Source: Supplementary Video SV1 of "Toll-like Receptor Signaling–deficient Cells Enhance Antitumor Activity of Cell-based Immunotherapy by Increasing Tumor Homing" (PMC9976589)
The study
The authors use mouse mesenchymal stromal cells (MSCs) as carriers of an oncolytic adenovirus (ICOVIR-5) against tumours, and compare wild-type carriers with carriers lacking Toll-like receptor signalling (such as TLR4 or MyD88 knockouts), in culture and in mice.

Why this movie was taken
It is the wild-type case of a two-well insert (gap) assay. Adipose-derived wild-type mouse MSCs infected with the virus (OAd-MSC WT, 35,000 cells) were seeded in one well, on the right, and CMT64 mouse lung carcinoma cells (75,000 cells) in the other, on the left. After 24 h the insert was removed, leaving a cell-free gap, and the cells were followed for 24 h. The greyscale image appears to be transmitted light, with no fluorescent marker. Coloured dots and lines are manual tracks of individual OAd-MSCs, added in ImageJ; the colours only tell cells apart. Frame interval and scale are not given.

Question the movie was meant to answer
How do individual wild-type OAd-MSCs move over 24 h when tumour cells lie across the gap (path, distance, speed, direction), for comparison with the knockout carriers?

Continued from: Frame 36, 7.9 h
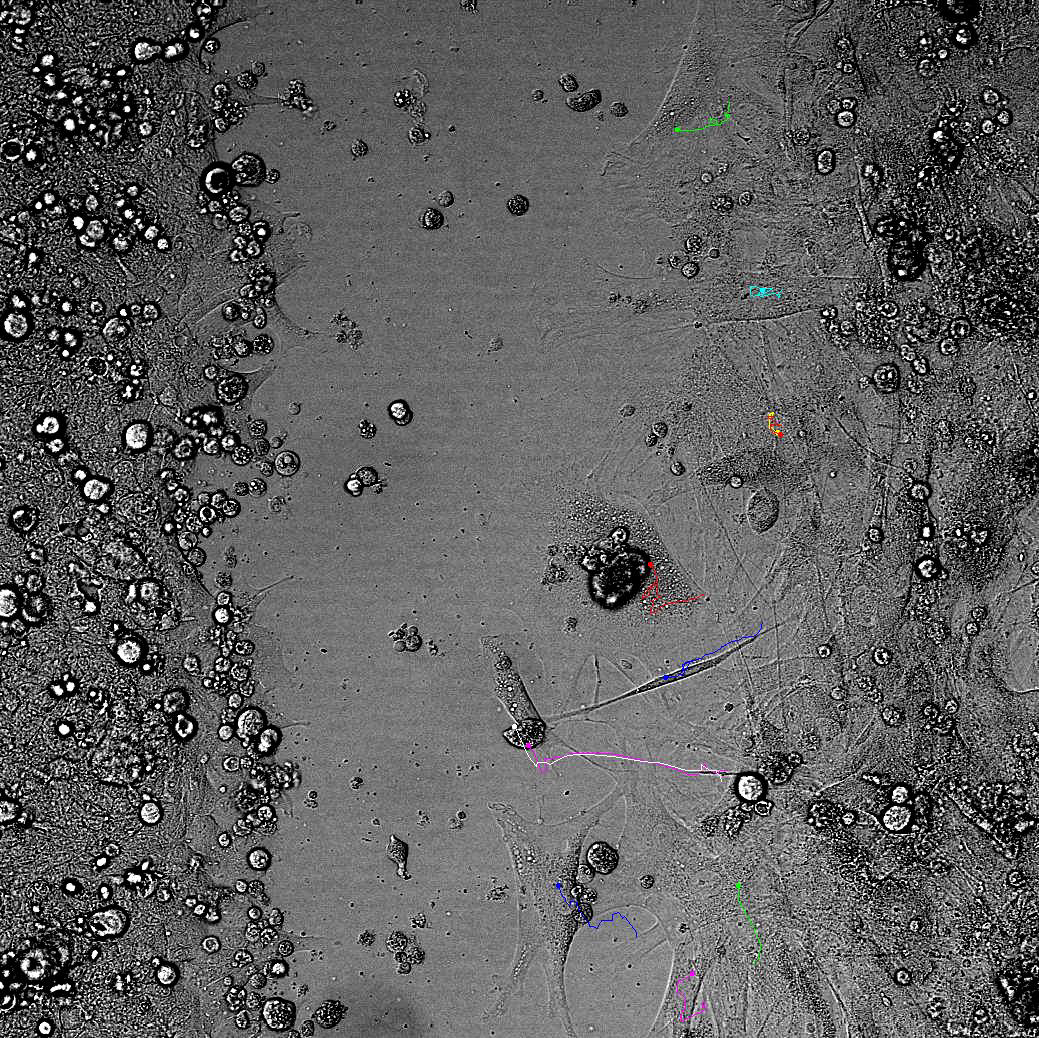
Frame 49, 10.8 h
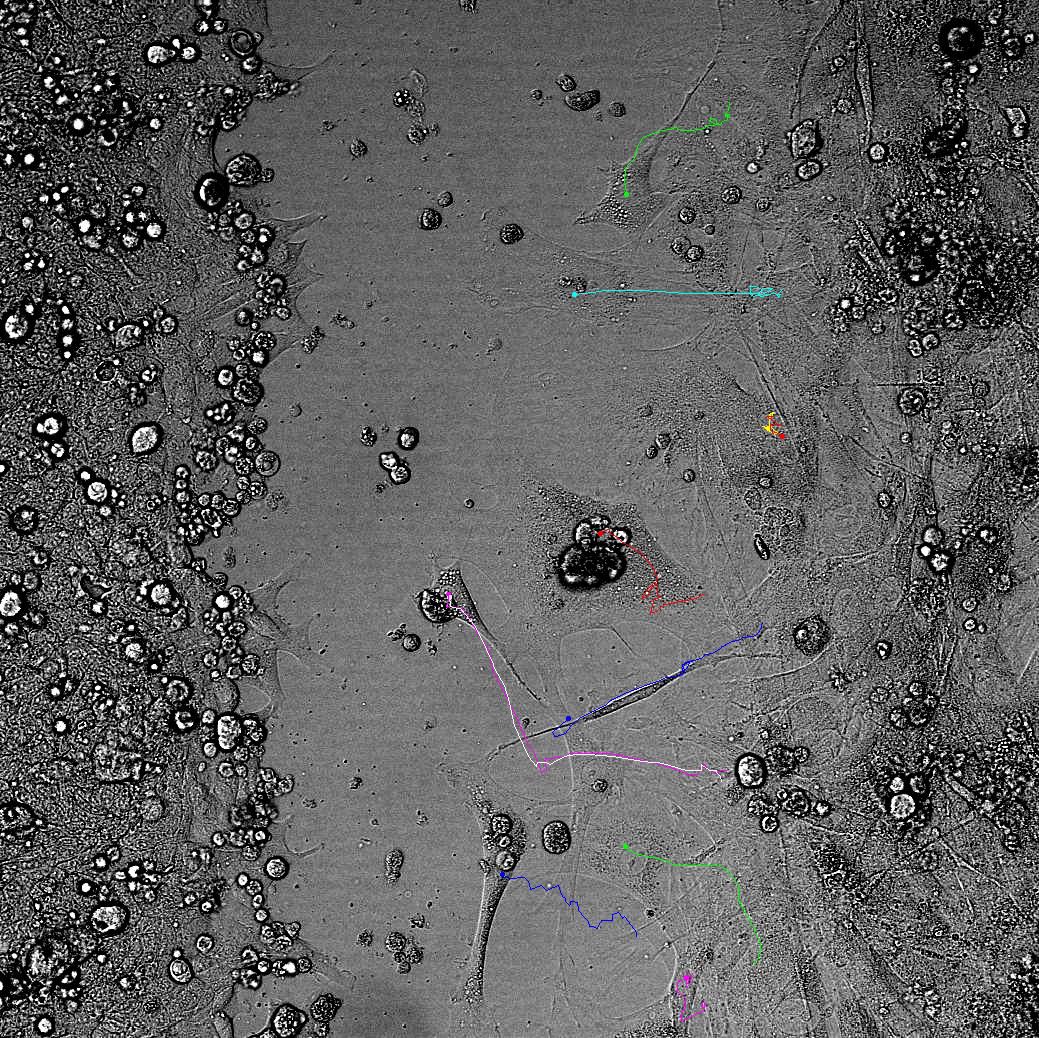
More MSCs now turn probing into sustained gapward crawling, so the front opens into separate travellers. The upper border-drifter and a lower marked cell curve off the border toward the gap. Between them, a previously stationary MSC advances almost straight across, though its flat, pale body makes its track less certain.

The leading traveller runs obliquely along the front and gapward, fastest before about 9.9 h, then slows with a new thin tail. The dark body stays at its side, so it is probably attached cargo. Once the traveller leaves, the spindle-shaped MSC's process extends past their former meeting point. Contact may therefore have held it back, but is not needed for its polarity. Its body then slips abruptly back toward the MSC layer between about 10.1 and 10.3 h, while its thin leading process stays out in the gap. The tip still grips, so the recoil probably comes from a stronger rear pull or lost adhesion under the body, not from detachment of the whole front. Its track point now lies ahead of the body.

The low leader collapses its two arms into a narrow body, moving modestly. CMT64 cells extend more pointed lamellae, but contact remains absent. The bias into free space is clearer, but the cause is not.

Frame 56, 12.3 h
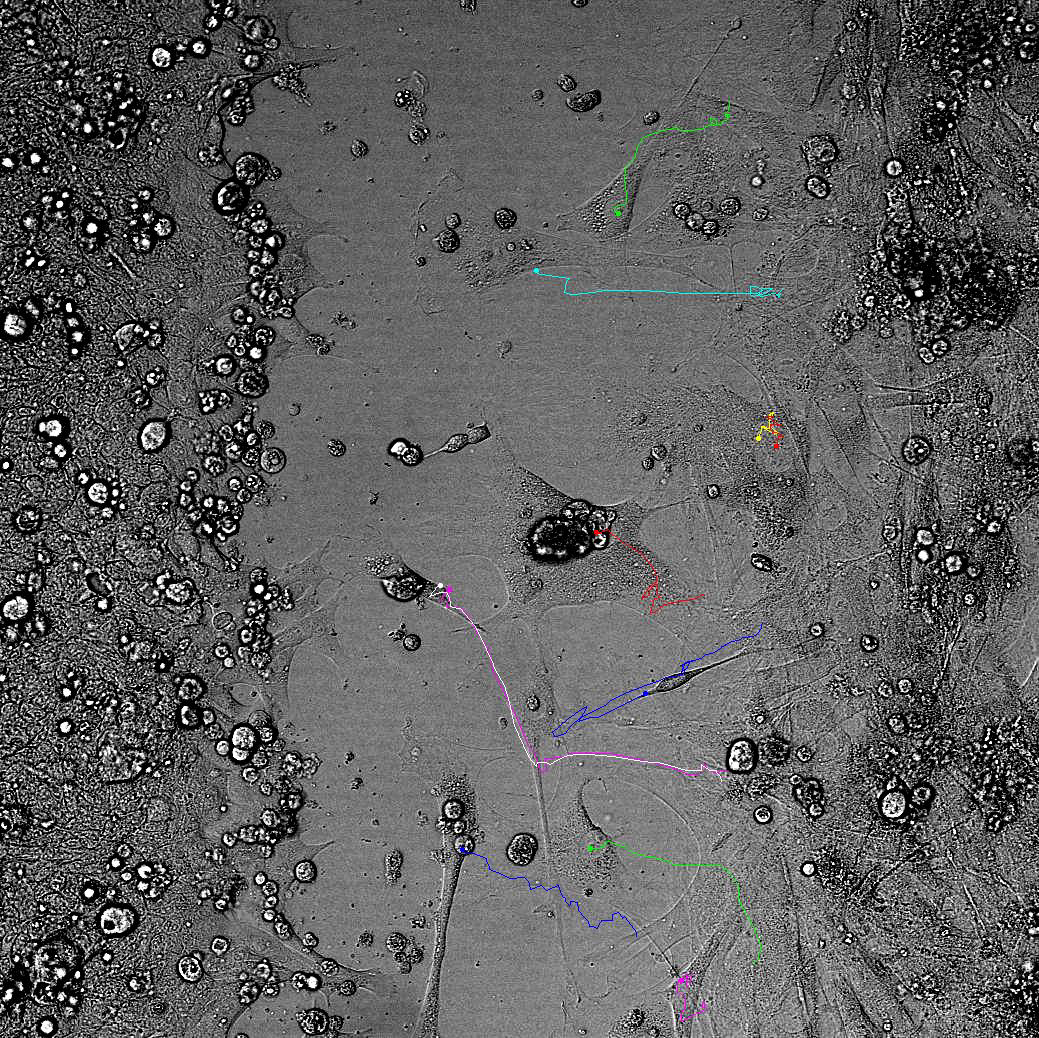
The front now shows opposite outcomes of the same traction machinery. The spindle-shaped MSC loses its remaining grip: its leading process holds until about 11.7 h, then withdraws quickly, and by 12.3 h the body has slid further back along its own path toward the MSC layer. This fits failure of the last front adhesions, with contraction pulling against a rear that stays anchored.

The leading traveller turns toward the tumour, sending out a granular lobe by 11.9 h while its long tail shortens. The dark body keeps a sharp outline of its own but flattens into a lens in line with this lobe. It is therefore soft and firmly attached, so an adherent cell, living or dying, is likelier than rigid debris. The track point lags behind it.

The low leader keeps crawling gapward with a long tail. The upper straight-running MSC also advances, but its abrupt sideways track step is probably repositioning of the mark.

One rounded cell in the gap spreads into a spindle, so not all of these are debris. CMT64 lamellae broaden, without contact.

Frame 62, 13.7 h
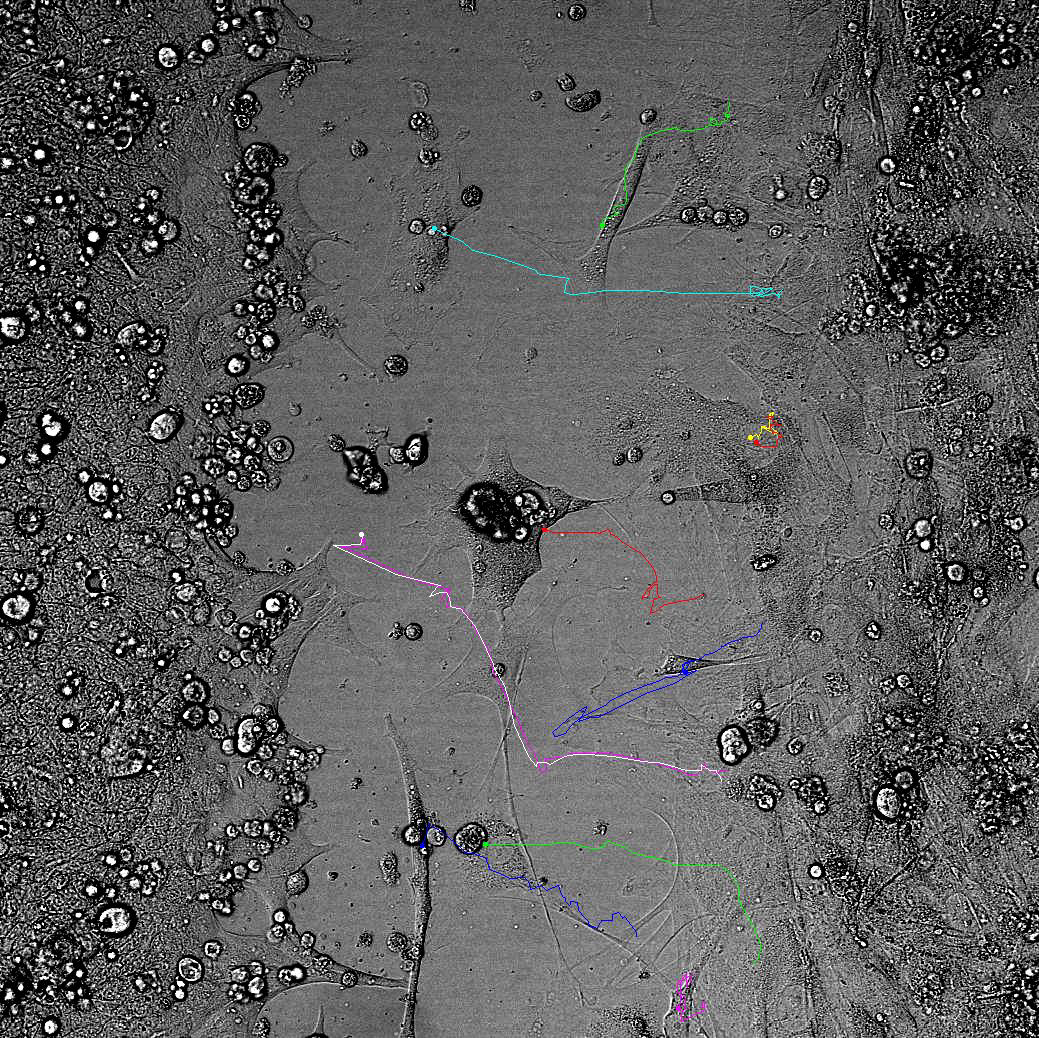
The two fronts now meet, and the leading traveller gets there first. It crawls quickly gapward until, at about 12.8 h, the dark body at its side touches the pointed tip of a CMT64 lamella, the first apparent tumour-carrier contact. It then stretches along the front, and its skirt meets the same tip again at 13.5 h. The dark body remains sharply outlined beside the spindle, so it still looks like an attached passenger. Between 13.5 and 13.7 h the long tail vanishes and the whole cell springs along its leading process as a compact, refractile body, leaving its track point on bare substrate. This fits sudden release of a tense rear, perhaps helped by contact, although nothing here tests contact as the trigger.

The low leader also meets the tumour: by about 13.5 h a long, pointed CMT64 process reaches its tail, as that MSC extends an arm along the front and its body edges gapward.

The MSC beneath the dark sphere suddenly retracts its broad rear skirt after 13.5 h, and the sphere moves gapward with it, supporting passive carriage. The upper straight-runner and the lower curving cell keep advancing, whereas the spindle-shaped MSC retreats into a short, splayed form. Contact therefore follows persistent crawling, without showing what guided it.

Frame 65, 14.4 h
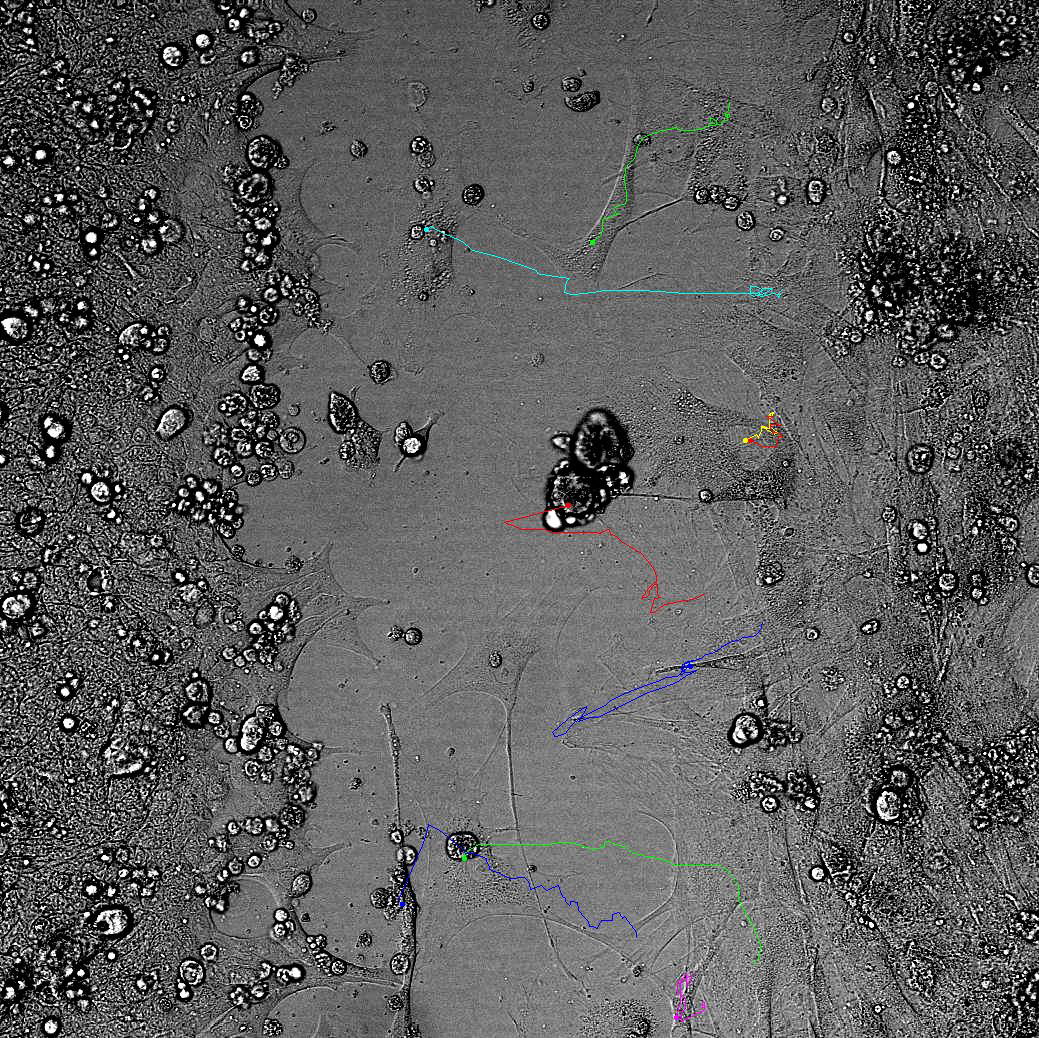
The marked MSC beneath the dark sphere loses its grip and rounds up. By 13.9 h it has drawn its spread body into narrow arms; by 14.1 h those arms are gone, and a compact, blebbed mass, sphere included, has recoiled toward the MSC layer on one thin strand. This fits contraction after front adhesions fail, perhaps from cell death or entry into mitosis. Viral lysis is less likely: in earlier work, mouse adipose MSCs did not amplify this virus or show cytopathic damage (PMC5542197). The skirt retraction I noted at 13.5 h was probably the start of this collapse. Its backward track step is recoil plus repositioning of a mark left on bare substrate, not crawling.

The leading traveller survives its recoil. It lands beside a cluster of rounded cells already present in the gap, puts out spikes by 13.9 h, and by 14.4 h spreads a broad granular skirt again with the dark body still attached. Two neighbouring bodies therefore do not mean division. Loss of its rear simply reset its shape, although its tracking stops here.

The low leader's body slides along its strand, parallel to the front, toward its CMT64 contact. The spindle-shaped MSC re-extends slightly, and the upper straight-runner nearly pauses.

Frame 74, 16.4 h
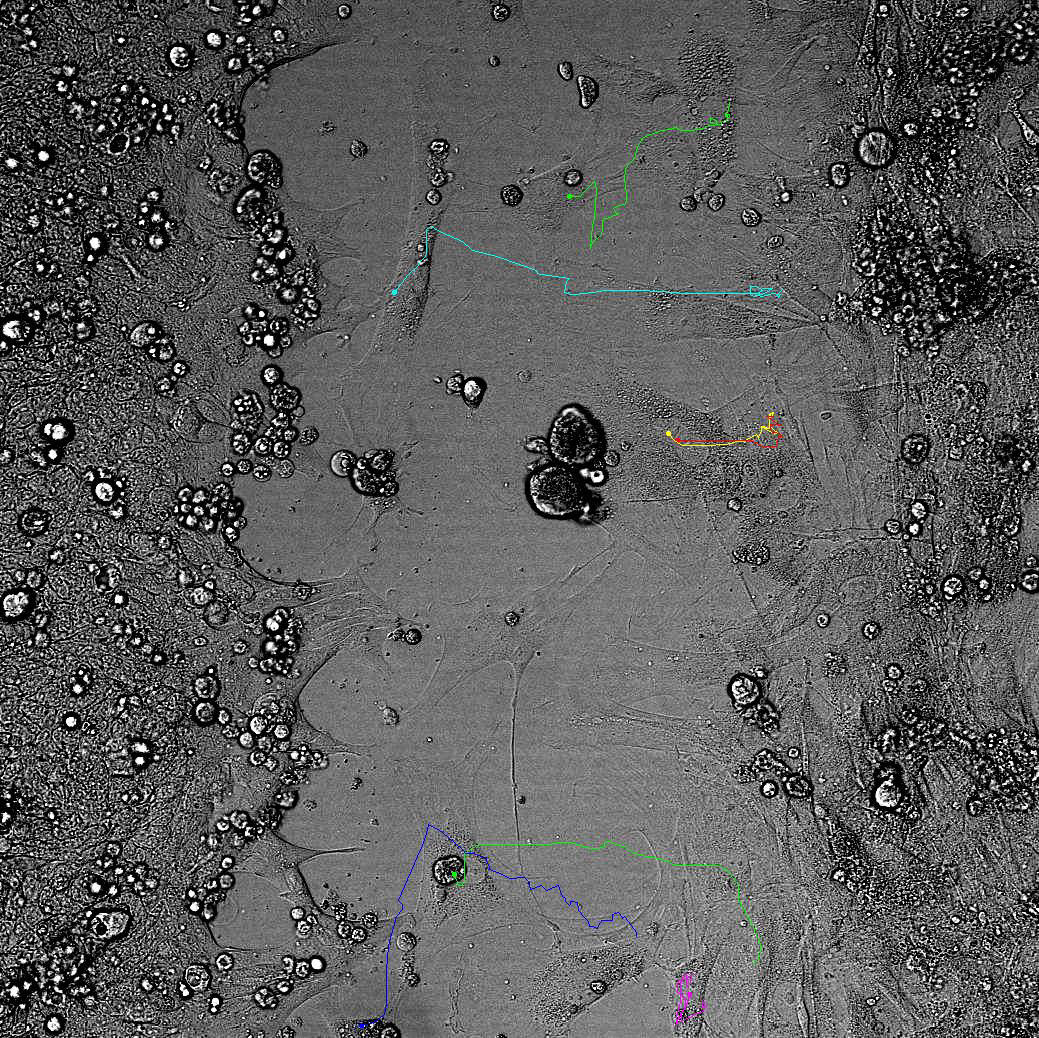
Tail release now turns stored tension into movement in the low leader. Between 14.8 and 15.0 h its long beaded strand largely disappears as the rear adhesion fails, and its body then travels along the CMT64 border to the edge of view. After contact it follows the tumour margin rather than entering it.

The upper straight-runner also turns along the front, its flat body narrowing into a spindle mainly after 15.3 h, with processes near CMT64 lamellae. A broad granular MSC that had lingered near the border advances steadily from about 14.6 h toward the collapsed cell.

That collapsed cell becomes smooth, dark and round, loses its strand by 16.1 h, and never respreads. Death is now likelier than mitosis, but no marker tests this or its cause. The untracked leading traveller, with its dark body, stays lively near the tumour margin: it sends a granular lobe back toward the CMT64 tip it had touched, recoils into a compact form at about 15.0 h, and re-extends several times without settling on one front. The nearby rounded cluster moves apart from it with thin spikes of its own. The spindle-shaped MSC's tracking ends after 15.3 h.

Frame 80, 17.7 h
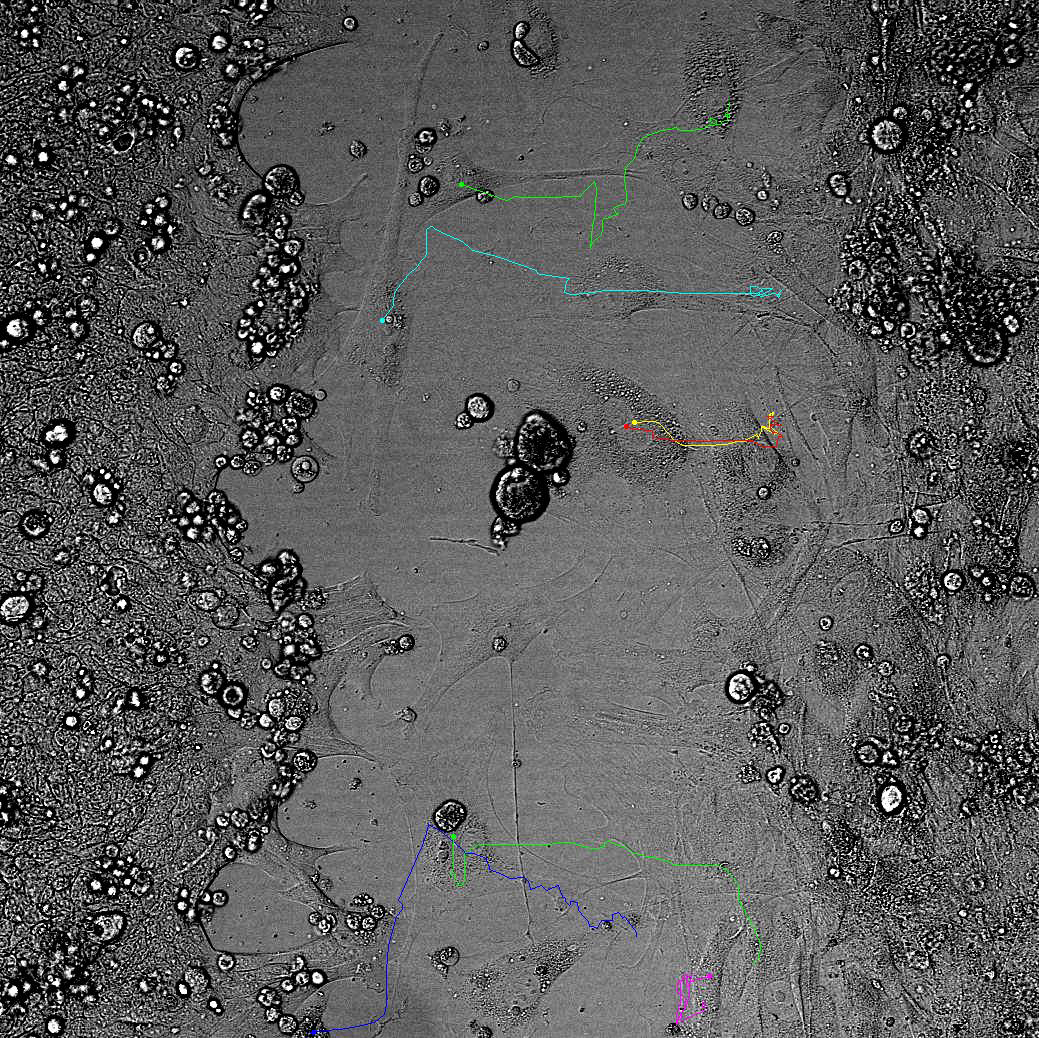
The former border-drifter has become a fast, polarised migrant: it crosses free space almost straight toward the tumour from 16.6 h, a pointed front leading and a long tail drawn thin behind. By 17.7 h it reaches the trailing process of the upper straight-runner, which instead slides along the front, stretched into a very long spindle. Probably their adhesions are oriented differently, so neighbours facing the same tumour still differ.

The broad granular MSC behind the collapsed cell also advances steadily. Its two tracks stay within one spread body, so they may not report two separate cells.

The lower curving cell reverses and creeps along the front, its refractile sphere travelling with it. The low leader's track turns toward the CMT64 side at the edge of view, so my reading that it only follows the margin is less secure.

The leading traveller, no longer marked but still carrying its dark body, stretches between the gap and the tumour side from about 17.0 h, then snaps onto the CMT64 margin between 17.5 and 17.7 h. A strand left behind in the gap suggests its tail tore, releasing tension. A carrier whose track ended earlier thus arrives after all, through the same stretch-and-recoil steps that moved it before.

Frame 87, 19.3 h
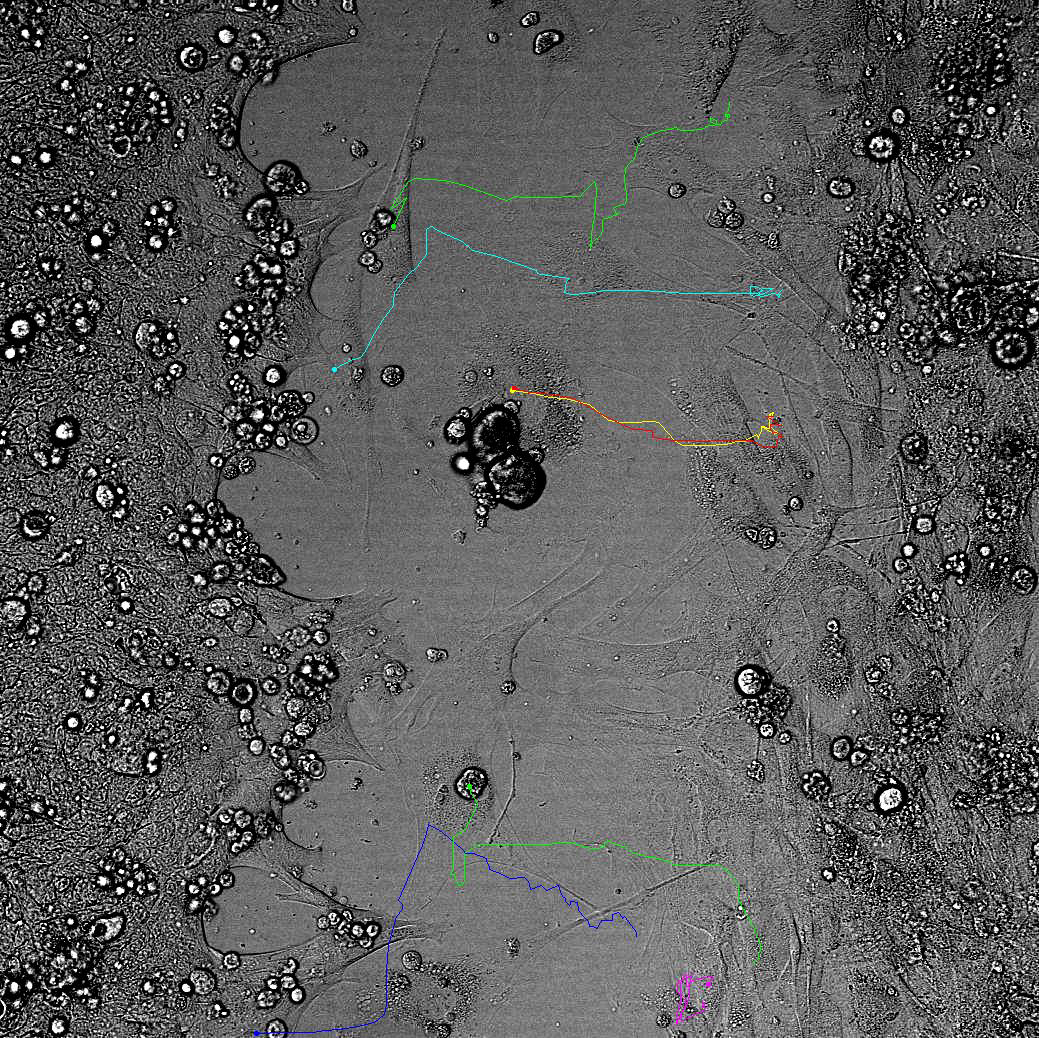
Contact now appears to redirect the carriers as much as free space does. The former border-drifter advances until about 18.4 h, then turns along the front beside the upper straight-runner's trailing process. Its own long tail is gone by 19.3 h, so it has probably released its rear and repolarised along its neighbour, as in contact guidance. The straight-runner itself curves back toward the CMT64 lamellae.

The broad granular MSC advances steadily to the collapsed cell's dark bodies. As it arrives they shift tumourward, then slowly pivot, perhaps pulled or pushed by its front. Its two track points converge, supporting a single tracked cell. Low in the field, an unmarked spread MSC also seems to cross toward the tumour.

The low leader's track now runs beyond the CMT64 margin, so my view that it only follows the border looks wrong, though whether it moves over or between tumour cells is unclear. The isolated strand shrinks into a clump by 19.1 h, fitting recoil of a torn tail. The lower curving cell keeps moving along the front with its sphere.

